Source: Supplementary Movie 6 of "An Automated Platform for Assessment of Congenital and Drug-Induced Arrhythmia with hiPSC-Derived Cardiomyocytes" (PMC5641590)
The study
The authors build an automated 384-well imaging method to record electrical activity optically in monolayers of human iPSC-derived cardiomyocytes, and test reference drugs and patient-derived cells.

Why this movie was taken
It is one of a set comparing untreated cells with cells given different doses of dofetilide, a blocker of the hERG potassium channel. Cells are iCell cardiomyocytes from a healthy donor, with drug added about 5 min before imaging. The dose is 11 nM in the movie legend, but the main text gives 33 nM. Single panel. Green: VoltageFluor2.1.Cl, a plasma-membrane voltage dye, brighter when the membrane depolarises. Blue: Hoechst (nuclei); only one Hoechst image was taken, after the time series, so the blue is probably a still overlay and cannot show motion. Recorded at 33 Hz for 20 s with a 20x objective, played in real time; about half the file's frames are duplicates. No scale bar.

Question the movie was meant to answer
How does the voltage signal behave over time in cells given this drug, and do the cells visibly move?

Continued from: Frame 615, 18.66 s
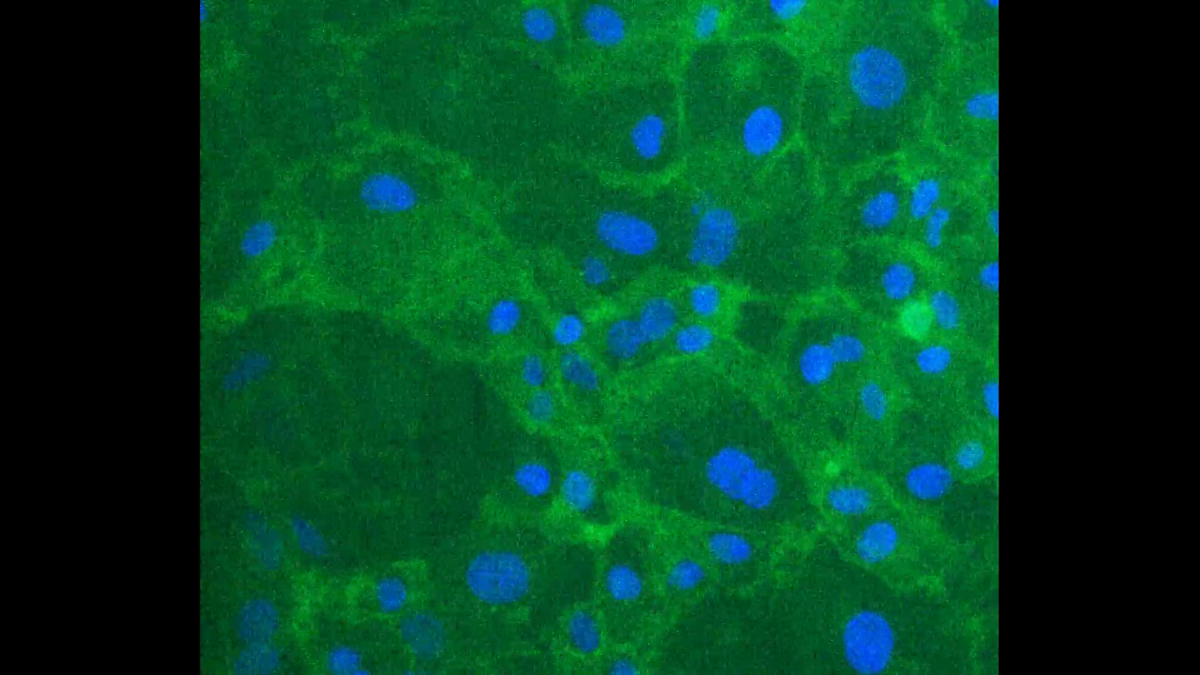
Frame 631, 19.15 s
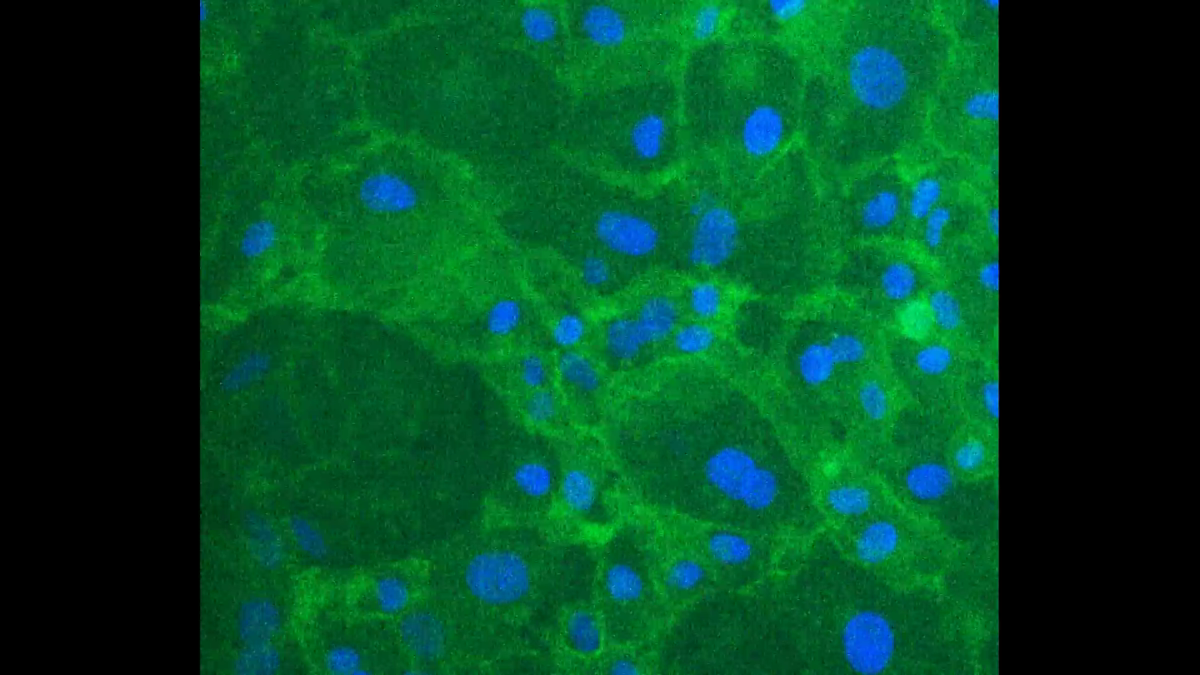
The sheet rests at its lowest level and then fires another action potential. VoltageFluor bottoms out at about 18.8 s, creeps upward to 19.09 s, as expected of slow diastolic depolarisation, and jumps by more than 5% by 19.15 s along borders and across thick areas throughout the coupled cells. The step falls away from the refresh at 18.75 s.

This upstroke comes about 2.4 s after the last, the longest cycle in the movie, and follows a beat with two afterdepolarisations. The cells spent most of that time repolarising and only a few tenths of a second near the low. After this deeper recovery the upstroke is large, probably because more sodium and calcium channels are available.

Contraction would only be starting at 19.15 s. The dim gap and membrane spot do not change shape reliably with voltage, so their appearance in one view does not show shortening.

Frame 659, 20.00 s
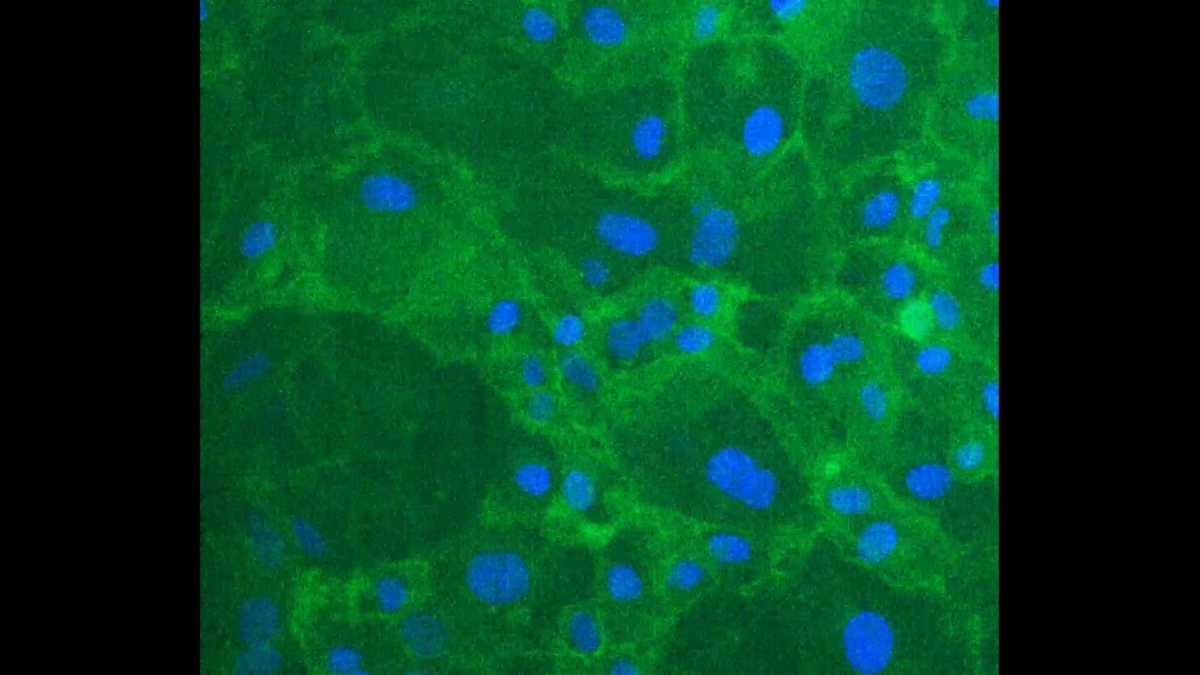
The sheet repolarises partway and is in another small depolarisation as the movie ends. VoltageFluor falls straight from its peak to about 19.5 s, without a plateau, then rises by less than 1% to a broad, low peak near 19.85 s and starts down by 20.00 s. It is still well above the level before the beat, so this action potential has already outlasted the 0.6 s of untreated cells in the same set. The low peak is probably an early afterdepolarisation.

The strand beside the large pale cell makes its clearest shift at 19.2-19.4 s, about 3% of a nuclear diameter, and returns as voltage falls. It follows the longest rest, which would let calcium stores and channels recover. Elsewhere movement stays close to noise.

Overall, ten full upstrokes come 1.5-2.4 s apart, each followed by one or two smaller depolarisations, so full recovery takes about 0.9-1.6 s. Triangular, interrupted repolarisation of this kind fits hERG block, and the same set's untreated cells show neither the small peaks nor the irregular timing.

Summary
In this coupled sheet of human iPSC-cardiomyocytes, sodium and L-type calcium currents should depolarise the cells, calcium entry should trigger shortening, and potassium currents, including IKr through hERG, should restore the resting voltage. Dofetilide slows that last step.

The sheet beats throughout the movie. After a small depolarisation at 0.55 s, VoltageFluor shows ten full upstrokes, at about 1.5, 3.8, 6.0, 8.15, 9.7, 11.2, 13.0, 15.1, 16.75 and 19.15 s. Each raises the displayed membrane signal by about 5-7% within one or two views. The signal then falls at once, without a flat plateau, and is interrupted by one or two smaller rises about 0.5-0.7 s apart before it reaches its low. These are probably early afterdepolarisations, shared across the field.

The cells keep their places. A bright strand beside the large pale cell shifts by about 2-3% of a nuclear diameter after most main upstrokes and returns, probably a weak contraction.

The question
The voltage signal rises fast, falls in a triangle and oscillates before recovering. From upstroke to 80% recovery, including the oscillations, takes about 0.9-1.6 s. Untreated cells in the same set beat every 1.6 s with a plateau, recover by 80% in about 0.6 s, and show no secondary rises. The upstrokes here are also smaller, about 6% against 14% in display units, perhaps because the cells start partly depolarised, though staining and scaling differ between wells. In other iPSC-cardiomyocytes, IKr block by E-4031 causes triangulation, early afterdepolarisations and a depolarised resting level (PMC7889062). The drug is therefore the likely cause of the changes, but one well per dose, compared between wells, cannot prove it, and the dose is uncertain.

The cells barely move visibly. Typical local shifts are several-fold smaller than in the untreated sheet, where most of the field moves with each beat. The still nuclei cannot test motion.

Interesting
1. Cycle length follows the number of afterdepolarisations. Beats with one are followed by the next upstroke after 1.5-1.75 s, and beats with two after 2.1-2.4 s, in all nine complete cycles. Irregular rhythm may therefore come from uneven repolarisation and not from the pacemaker. The pattern is clear but the sample is small. The same well before and after drug, with a low dose of an L-type calcium channel blocker added, would test it.

2. Broad, weakly stained cells change little when thicker neighbours brighten: about 2% in the dimmest areas against 6% in the brightest. They may be thin cardiomyocytes with little membrane in the light path, or non-cardiomyocytes, and part of their signal may be scattered from neighbours. The difference is measured, but its cause is uncertain. Background-corrected traces from each cell, then troponin and connexin-43 staining, could separate these.

3. Several nuclei lie in touching pairs, including one pair in a large, dim cell, and nuclear size varies widely. Some cells may be binucleate or polyploid, which could affect cell size and electrical load. The pairs are clear, but shared cytoplasm is not, so confidence is moderate. Border staining with confocal imaging and DNA-content measurement would test this.

